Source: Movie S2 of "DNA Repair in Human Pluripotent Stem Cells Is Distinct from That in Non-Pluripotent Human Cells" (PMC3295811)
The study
The authors compare human pluripotent stem cells (embryonic and induced) with non-pluripotent cells such as fibroblasts, measuring DNA damage, the capacity of several DNA repair pathways, and the response of the cells to DNA-damaging agents.

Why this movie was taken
It follows living H9 human embryonic stem cells, grown on Matrigel-coated chamber slides, after a single exposure to ultraviolet C radiation (10 J/m2). A separate movie of an unirradiated colony is the control. Imaging is label-free differential interference contrast (DIC) in a chamber at 37 °C and 5% CO2; there is no fluorescent marker, so grey levels show only cell shape and optical contrast. Single panel, 36 frames. Images were taken every 30 min; the caption says 24 h, but the text says 18 h, which fits the frame count better. The delay between exposure and the first frame is not stated. No clock or scale bar is visible in the first and last frames.

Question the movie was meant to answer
How do the cells look and behave in the hours after this UVC dose, and if anything changes, when and where?

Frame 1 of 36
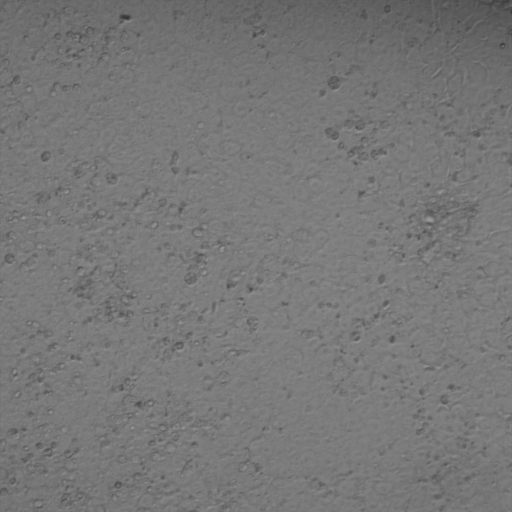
H9 embryonic stem cells grow as an epithelium-like colony, held to one another by E-cadherin junctions and to the Matrigel by integrins. From other work, these cells cycle fast with a short G1, and they keep their mitochondria close to the threshold for apoptosis. UVC links neighbouring pyrimidines in their DNA, and these lesions stall RNA polymerase and replication forks. Nucleotide excision repair can cut them out, while ATR and p53 signalling can halt the cycle or trigger death. The movie tests which outcome prevails at 10 J/m2. DIC cannot show the lesions or their repair, only their consequences for cell shape, adhesion and division.

At this point the colony is still largely an intact sheet: most cells lie flat and closely joined, so their outlines and nuclei give only faint relief. Longer, spindle-shaped cells lie along one margin, possibly spontaneously differentiated cells, next to a denser, heaped patch. Rounded cells and small granular bodies sit singly or in clusters on the sheet. Some may be dividing cells, but the smaller, irregular ones are more likely dead cells and fragments. Because stem cell cultures routinely shed dead cells, and the delay since exposure is unknown, these cannot yet be attributed to UVC. They are the baseline for what follows.

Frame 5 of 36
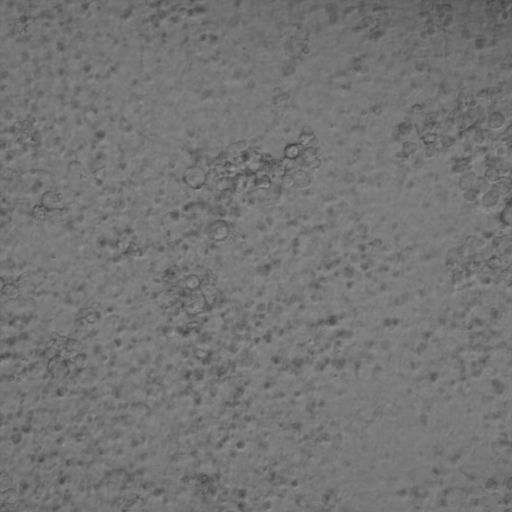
More cells appear to be rounding up and gathering in clumps over these two hours, as expected if they are losing their hold on neighbours and Matrigel. Small round bodies are more conspicuous from the first half hour, and by now one central group and another along a margin contain large, smooth, pale spheres among granular fragments. The spheres are probably ballooned cells or big membrane blisters, and the fragments dying cells. One large sphere keeps its place from 1 h to 2 h, so it is still held.

Apoptosis would explain this: caspases cut junction and adhesion proteins, while ROCK-driven actomyosin contraction rounds and blebs the cell. Later loss of membrane integrity would let water in and swell it. Primed mitochondria could make the switch this quick, but DIC shows neither caspases nor p53.

The focal plane seems to have risen above the sheet, so the faded flat cells may still be attached, and the increase in rounded bodies is partly optical. Between 1 h and 1.5 h the field also jumps by about an eighth of its width. That carries most of the spindle-shaped zone out of view, so its disappearance says nothing about those cells' survival, and it brings the central group nearer the middle. Some areas stay nearly free of rounded bodies, so the response looks patchy.

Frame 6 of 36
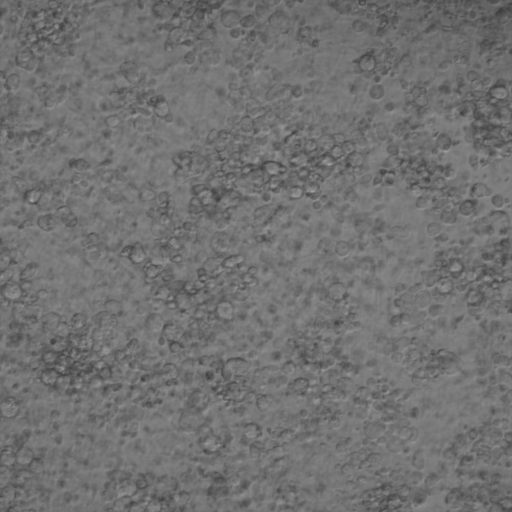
Rounding and fragmentation now extend through much of the colony, about 2.5 h into the recording. Smooth spheres, knobbly cells and grape-like clusters of small bodies lie side by side, as expected if neighbouring cells are dying asynchronously: some only detached or swollen, others already broken into probable apoptotic bodies. Few individual cells can be matched to the previous frame, which fits weakly attached cells drifting and regrouping, although a shifted field could do the same.

The change is too abrupt to be all new death in 30 min. Many blurred spots half an hour ago were probably rounded cells outside the focal plane, so the patchiness I noted earlier was partly optical: the nearly clear area beside the central group now holds scattered spheres.

Damage signalling may not be acting alone. In other work, human embryonic stem cells that lose E-cadherin contacts hyperactivate ROCK and myosin, bleb and die, so each detachment could push loosened cells further toward death.

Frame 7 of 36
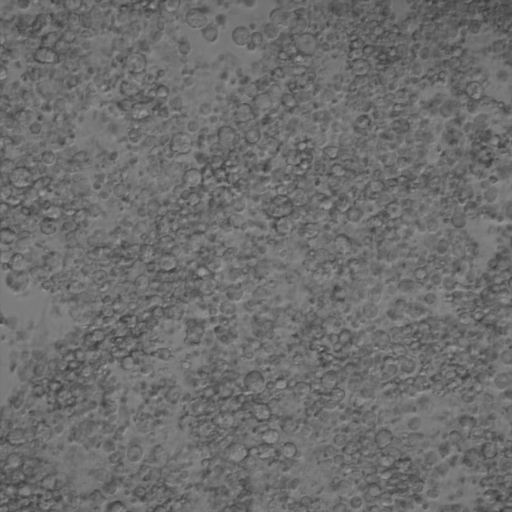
The colony has now largely lost its organisation as a sheet. At 3 h into the recording, rounded cells, swollen spheres and small fragments crowd almost the whole field, including much of the ground between the earlier clumps, and no continuous flat epithelium can be made out. Smooth gaps now open along the margins, with loose bodies at their edges, as expected if junctions and Matrigel attachments are failing and cells drift apart or pile up. DIC cannot show whether flat cells remain beneath.

So widespread a response would fit a population that is mostly in S phase, as is known for these cells: many would run replication forks into UVC lesions at about the same time, and primed mitochondria would need little further signal. With no macrophages in the culture, remains probably accumulate.

Few cells can be matched across the interval, so drift or a focal shift, as well as new death, may contribute to this sudden crowding.

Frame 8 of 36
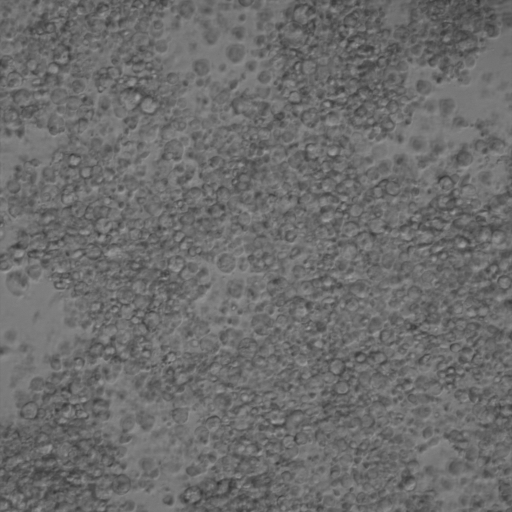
The dying cells now seem to be regrouping rather than changing state: rounded bodies pack into dense, heaped masses while smooth, cell-poor gaps widen between them, most clearly along the margin opposite the older gap. Thirty minutes is too short for clearance without phagocytes, so cells have probably shifted as loose rafts, carried by medium flow and held by residual junctions, or by sticky DNA from ruptured cells. One large sphere beside the older gap appears to have kept its place while most others cannot be matched, which argues for loose cells moving over a partly anchored layer more than for a simple shift of the field.

Blurred spheres within the gaps lie at another height, probably afloat or settling. No flat cells are visible there, although they could lie out of focus. The crowding I noted half an hour ago therefore partly reflected where loose cells had drifted, and cannot measure how many had died. I see no sign of respreading or recovery.

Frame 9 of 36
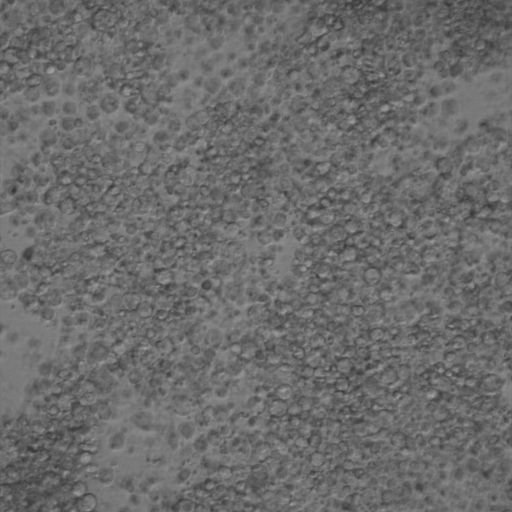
The rounded cells are still being redistributed as a loose layer, with no clear further step in their death over this half hour. Gaps both open and close: a small clearing appears near the colony centre and the lower one broadens, while bodies now encroach on the gap along the opposite margin and fill a small one below it. The cells entering these gaps are round, not flat with leading edges, so passive drift and settling explain the filling better than migration or regrowth. In an upper corner, a packed heap gives way to separate, evenly rounded cells, as expected if few junctions still bind them.

A large blurred body in the marginal gap stays nearly in place while its surroundings change. I earlier called such bodies probably afloat, but this one is more likely stuck to the Matrigel below focus.

Intact-looking spheres remain among the fragments, but DIC cannot show whether they are viable.

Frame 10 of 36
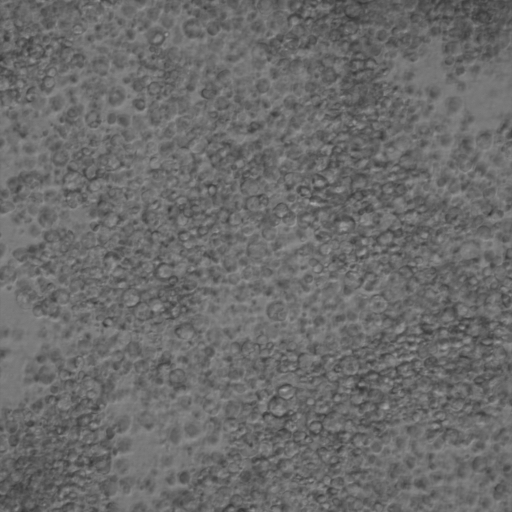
The loose cells keep reshuffling into thicker and thinner piles, and the death programme shows no clear new stage. The small clearing near the colony centre has filled, as has much of the paler area near the upper edge, again with round bodies rather than spreading cells. Meanwhile cells heap into bands on either side of a thinner, blurred zone, so the layer now seems to lie at several heights. Slow settling and medium flow, with patchy residual adhesion, would produce this without any active migration.

That adhesion still holds in places: two neighbouring large spheres below the centre keep their positions, as does the blurred body in the marginal gap, which supports its being stuck down. Most cells around them cannot be matched.

One large sphere near the centre has granular contents gathered to one side and a clear remainder, as expected if a dying cell's cytoplasm shrinks away from a ballooned membrane. DIC cannot confirm that, and no flat cells are respreading.

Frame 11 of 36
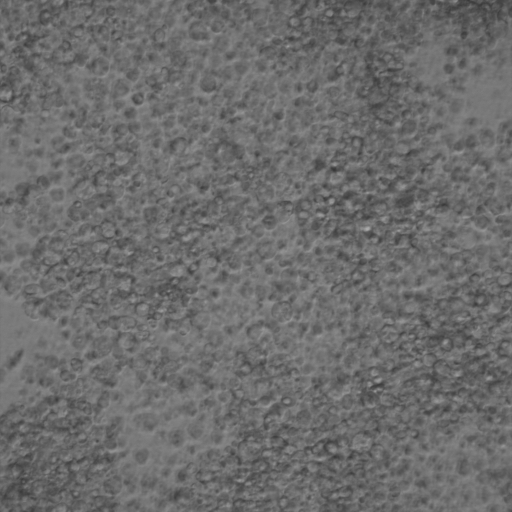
The colony's remains are still a loose, shifting pile of rounded cells and fragments, and this half hour brings no clear new stage of death. The thinner zone between the two heaped bands broadens, while the lower band stays dense toward its outer end. Weakly held cells sliding or settling would do this, though many bodies in the zone are blurred, so a change in height could exaggerate it.

The two large spheres below the centre can no longer be matched with confidence, so their adhesion was probably temporary. The blurred body in the marginal gap stays almost in place, though fainter, which still fits attachment.

The large sphere near the centre also remains, but its granular contents now look more evenly spread. That weakens my earlier reading of cytoplasm shrinking to one side; it may have rotated or been sectioned differently. The gaps persist without visible flat cells advancing into them, so there is no sign of recovery.

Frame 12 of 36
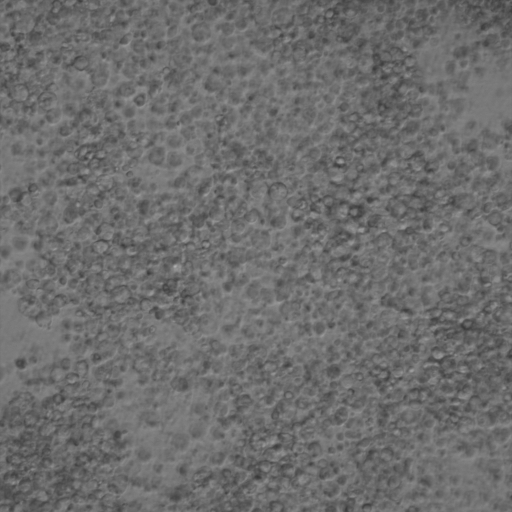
The colony's remains seem to have two populations: loose cells that keep exchanging places, and a sparse set still held to the substrate. In the lower gap, three blurred bodies keep nearly the same positions while most sharply focused cells in the surrounding heaps cannot be matched. Residual integrin attachment, or debris sticking to Matrigel, would anchor them below the mobile layer. This extends to several bodies what I inferred earlier from one, so fewer of the gap bodies are afloat than I first proposed.

The lower heaped band thins on its inner side but stays dense toward its outer end, and blurred small bodies fill the zone between the bands. The densest heaped areas shrink by about a quarter in this half hour, as expected if the pile is settling into a thinner layer, though a slight loss of focus may contribute. The large granular sphere near the centre fades to a faint ring at nearly the same place, so it has more likely left focus than burst or drifted away.

At about 5.5 h, swollen spheres and fragments still coexist, and no flat cells visibly re-enter the gaps. The shape changes of death appear to have slowed, although the heaps are still thinning.

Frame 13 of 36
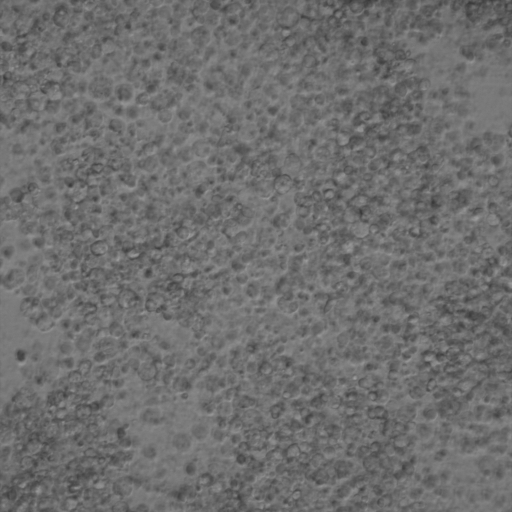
The colony's remains stay in the same state at about 6 h: rounded cells and fragments exchange places, while a minority remain held. The anchored set now looks larger than I described. Besides the blurred bodies in the lower gap, a lobed cluster along the edge of the older marginal gap, the one that opened first, keeps its place and form, and so does a smooth sphere a little further in. A whole cluster holding together suggests that some cell-cell adhesion, or sticky debris, survives alongside attachment to Matrigel.

Within the heaps most bodies cannot be matched, and the dense outer band has rearranged without dispersing, which fits passive settling. A sphere near the centre, probably the same one in both frames, keeps a distinct rim around granular contents. The large granular sphere just below it, faint half an hour ago, is sharp again at about the same place, so its fading was a change of focus and not rupture. Neither swollen cell has burst.

A thin, curved outline appears in the thinner zone inside that band. It could be the edge of an underlying flat cell or a strand of debris; one frame cannot tell. Elsewhere no cells visibly spread or divide.

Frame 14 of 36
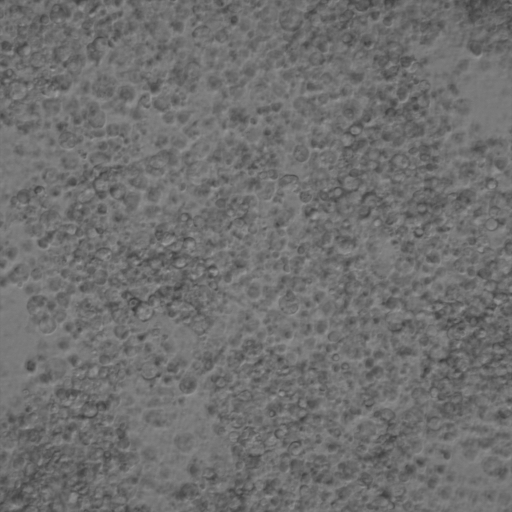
The colony's remains are still rearranging without a clear new stage of death, and the held minority keeps its place. The lobed cluster beside the marginal gap persists with plump, rounded outlines, as do the smooth sphere further in, the large granular sphere just below the centre and a neighbouring pair near the upper margin. Residual attachment, to Matrigel or to material beneath, would explain this.

That hold is incomplete. A compact dark body in the marginal gap, probably the same one in both frames, has moved about one body width toward the heaped cells, so not everything in the gaps is firmly anchored. A sharply outlined sphere now sits at the upper edge of the lower gap. A blurred body occupied the same place for at least the past hour, so the sphere has more likely come into focus, perhaps with some swelling, than drifted in.

The thin curved outline I noted last time is gone, which favours a mobile strand or focal effect over an underlying flat cell. The outer band stays dense, and I see no respreading.

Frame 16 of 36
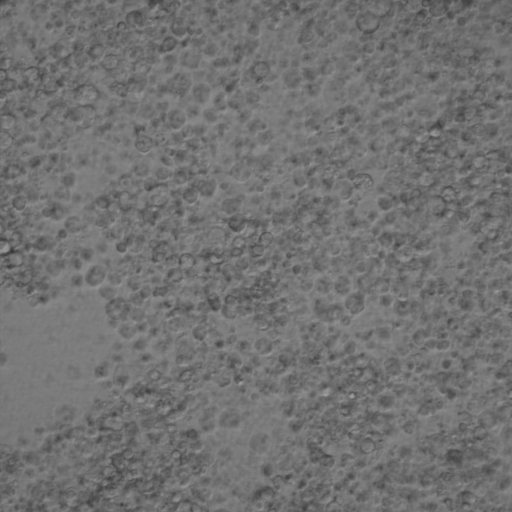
The loose remains are starting to settle at about 7.5 h. Over the last half hour roughly half of the small areas of the colony keep their pattern, against about a quarter between 6 h and 6.5 h, so what stays in place is no longer a small minority. In that half hour the lobed cluster, the compact dark body below it, two blurred bodies in the lower gap and a crescent-edged cell near the centre are all displaced together with their spacing nearly unchanged, by about a seventh of the field width, so the field shifted rather than the cells migrating. This supports common anchorage to Matrigel or to adherent remains, and the dark body that had moved earlier now appears held. The heaps also lose relief without further blurring, as expected if the pile flattens and dying cells shrink or empty.

The marginal gap looks larger mainly because more of it has come into view. It is broad, smooth and almost cell-free, with no visible flat cells advancing into it. The sharp sphere at the lower gap had already lost its outline half an hour ago, before the shift, leaving a small irregular body at its site; it ruptured in place or left focus. Swollen spheres persist beside fragments, without visible respreading.

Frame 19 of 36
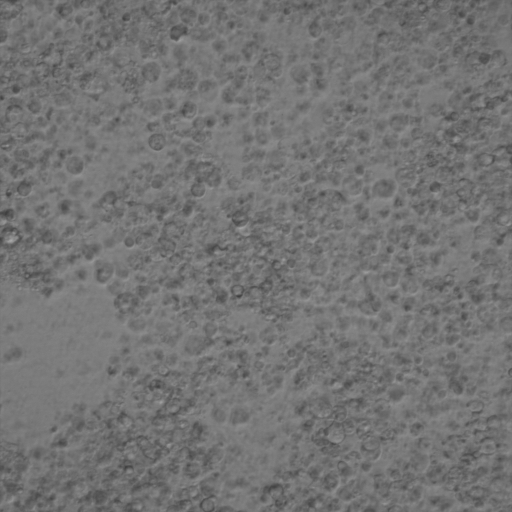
The remains are locking into place at about 9 h: about four fifths of small areas now keep their pattern over half an hour, although only about a third keep it across the whole 1.5 h, so slow creep and shape change continue. The lobed cluster, the large sphere above it and a blurred body in each gap shift by nearly the same amount, so the field drifted over an anchored set. The crescent-edged cell near the centre lags behind them, so it more likely rides on a looser layer.

Swollen cells have begun to fail singly. In the lower gap, a round blurred body keeps its size until 8.5 h, then within 30 min leaves only specks at its site. Its neighbour is unchanged, so membrane rupture explains this better than defocus. The large granular sphere just below the centre shrinks at about 8 h to a smaller body with dark contents, probably by the same route.

Across the colony, within half an hour, a larger smooth sphere appears beside a small dark body, where an irregular, crescent-edged cell had lain, and it persists. That cell may have swollen as its membrane failed, but another could have rolled in. The central heap looks more granular, as late fragmentation would produce. The marginal gap stays free of spreading cells, with no sign of recovery.

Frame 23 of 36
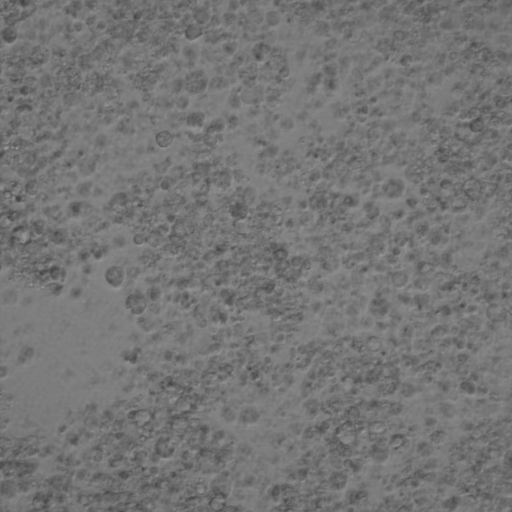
The remains are now largely immobile at about 11 h, the end of a gradual settling: nearly all small areas keep their pattern over the last half hour, and about half keep it across two hours. The lobed cluster, the sphere above it, the large sphere across the colony and a pale swollen sphere in a heap all shift together with the field. So most heaped material is now held too, probably because it has settled and stuck through residual adhesion or DNA from ruptured cells.

The blurred body that vanished from the lower gap does not return. The pair seen there now is its old neighbour and another body beside it, both in place through these two hours, so the loss was lasting, as rupture would make it. The crescent-edged cell near the centre again fails to follow the shared shift, which supports a looser hold.

Above the central heap, a sharply round sphere keeps its size until 9.5 h, then within 30 min becomes a small irregular remnant at the same site, probably another membrane rupture. The sphere above the lobed cluster now looks more uniformly granular and sharply round, through rotation or further swelling. Pale spheres that persist for hours suggest slow rupture, not viability. No flat cells visibly enter the gaps.

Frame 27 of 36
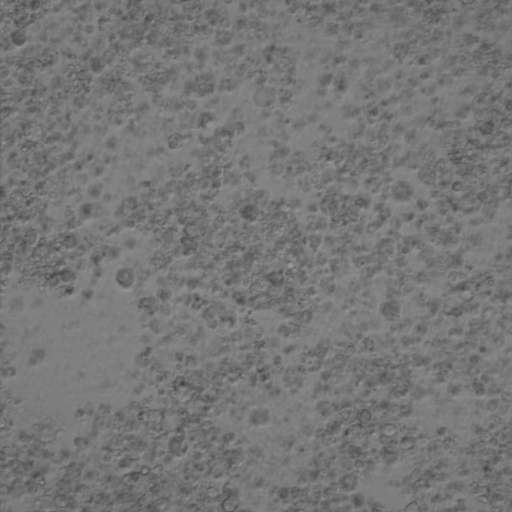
Swollen cells held in place keep failing one at a time, while most of the remains keep their spacing through the shared field drift, to about 13 h. Above the marginal gap, a round sphere linked to a neighbouring clump keeps its size for an hour, then within 30 min shrinks to a small irregular body at the same site. Rupture of its overstretched membrane would produce that: swelling ends, fluid escapes, and cytoskeleton and nuclear debris stay stuck. A burst blister on a smaller corpse is also possible.

The main round member of the lobed cluster loses its smooth outline half an hour later, probably the same way. Two small spheres nearby vanish, through rupture, detachment or defocus. In the lower gap, one of the paired blurred bodies is reduced to a faint trace within 30 min while its neighbour stays unchanged, so rupture fits better than a change of focus.

Other spheres persist, including the one above the lobed cluster, so late membrane failure is asynchronous. No flat cells visibly return.

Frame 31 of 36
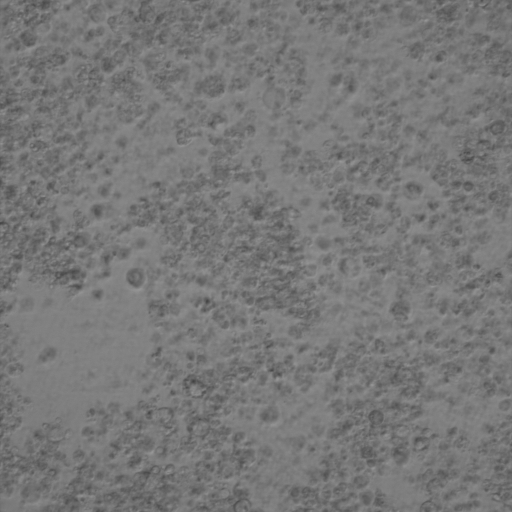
Swollen cells continue to fail one at a time to about 15 h, while nearly all the held debris keeps its spacing through the shared field drift. Across the colony from the marginal gap, a large granular sphere holds its size for half an hour, then within the next becomes smaller, with a dark body at the same site. Loss of membrane integrity and escape of fluid, leaving condensed remains, would explain this; rotation or defocus is less likely because the smaller form persists. In the same half hour, a sphere below the marginal gap disappears, by rupture or detachment. The sphere at that gap's upper edge survives.

The central heap loses most of its recognisable spheres and becomes a finely granular mass with a sharper edge, next to a thinning zone where a pale, crescent-edged sphere becomes distinct. Fragments are probably collapsing and sticking together, perhaps through released DNA, although focus could sharpen that texture.

Slow drift of the field now brings more remains into view on the far side of the marginal gap. So the gap is a hole that opened within the colony's remains, not bare ground beyond the colony's edge. No flat cells visibly enter it.

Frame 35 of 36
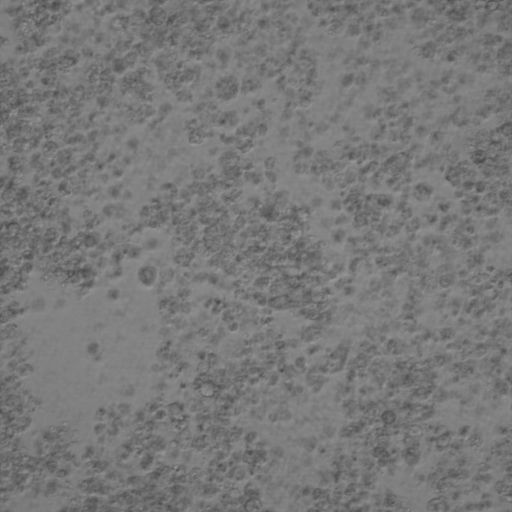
Swollen cells are still failing singly at about 17 h. To the side of the central heap farther from the marginal gap, a large granular sphere holds its size for half an hour, then within the next becomes a few small bodies that stay at its site. As in earlier collapses, its membrane probably ruptured and left sticky remains. A blurred, swollen body below the central heap collapses in the same half hour to a small ring and fragments that also stay. A large pale sphere above the heap had gone half an hour earlier without a clear remnant; a burst, nearly empty membrane would leave little, but detachment is possible. The spheres at the marginal gap's upper edge and in the lower heap persist.

In the marginal gap, a blurred, paired body moves inward well beyond the shared field drift, mostly in the first half hour, turns, then slows and nearly stops. A corpse losing its hold, being carried by the medium and sticking again would do this; slowing without a visible leading edge argues against migration. The gap remains without visible spreading cells, so there is still no sign of recovery.

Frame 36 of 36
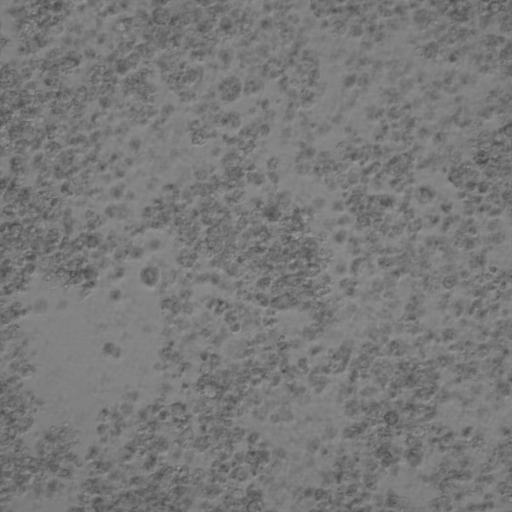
The remains of the colony end the recording at about 17.5 h in the same terminal state, with no clear new membrane rupture in this half hour. The spheres at the marginal gap's upper edge and in the lower heap persist, and the central heap and its surrounding clumps move together with the small field drift, so most remains are still stuck down.

The paired body in the marginal gap is the exception: it moves inward by roughly its own width beyond that drift, and turns. I earlier suggested that it had stuck again; its hold was at most brief, and a corpse being rolled by the medium fits better than a crawling cell.

No flat cells are visible in the gaps, and no division or recovery is evident. Widespread, asynchronous death is the likeliest outcome, with apoptosis of damage-sensitive stem cells the probable route; in other work, human embryonic stem cells die through p53 after UV (PMC3219675). DIC alone cannot confirm that route here. The unirradiated colony, filmed separately, gathers some rounded bodies on its surface but stays a flat sheet and spreads, which supports attributing this loss to UVC rather than to culture or imaging.

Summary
Human embryonic stem cells survive as a sheet joined by E-cadherin and held to Matrigel by integrins. From other work, UVC lesions stall their replication and transcription, and they undergo p53-dependent apoptosis readily (PMC3219675). DIC shows only the consequences. At the start, most H9 cells lay flat and joined, with scattered rounded cells and fragments. By 2 h rounded cells and swollen spheres were gathering, and by 3–3.5 h they crowded most of the field while smooth gaps opened, so the sheet had lost its visible organisation; a focal change exaggerated the speed. The loose cells then settled gradually. Hardly any area kept its pattern over half an hour at 4 h, about half did at 7.5 h, four fifths at 9 h and nearly all by 11 h, while the heaps thinned and lost relief. From about 8 to 16 h individual swollen spheres abruptly became small remnants, probably as membranes ruptured, and the central heap turned granular. At 17.5 h debris remained, without visible respreading or division.

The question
After this dose the cells round up, separate, swell and fragment across nearly the whole field, mostly within the first 3–3.5 h of recording, and do not visibly recover by 17.5 h. Frames 1, 5, 7 and 8 show the loss of the sheet, frames 13, 16, 19 and 23 the settling of the remains, and frames 19–35 the collapse of single spheres. The separate unirradiated colony gathers some rounded bodies but stays flat and spreads over its whole recording, so UVC is the likely cause. The movie answers clearly what the colony becomes, but only partly when and where: the delay after exposure is unknown, focus changes, the field drifts and jumps twice (at about 1.5 and 7.5 h), and loose cells move. It cannot prove apoptosis or exclude surviving flat cells out of focus, and the control is one different, smaller-looking colony.

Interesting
Some swollen spheres last for hours, then collapse singly (frames 19, 21, 26, 29 and 33). In other cells, apoptotic bodies not cleared by phagocytes go on to secondary necrosis, and swelling activates the membrane-rupture protein NINJ1 (PMC10657445); the same may happen here. I am fairly sure of the collapses, less of the cause. Annexin V, a caspase-3/7 reporter and propidium iodide, with a caspase inhibitor or NINJ1 knockout, would test it.

Detachment may spread death: rounding is so rapid and widespread that lost E-cadherin contact, through the ROCK and myosin hyperactivation known from dissociated human embryonic stem cells (PMC3065488), could add to DNA damage. This is a guess. Adding a ROCK inhibitor after UVC, with an E-cadherin reporter and p53 knockdown, could separate the two.

Remains become steadily less mobile until 11 h, and the central heap coheres by 15 h. Released DNA might glue them, or residual adhesions might persist. I am sure of the reduced mobility, unsure of the glue. DNase treatment and a cell-impermeant DNA dye, compared with integrin or cadherin blockade, would distinguish them.

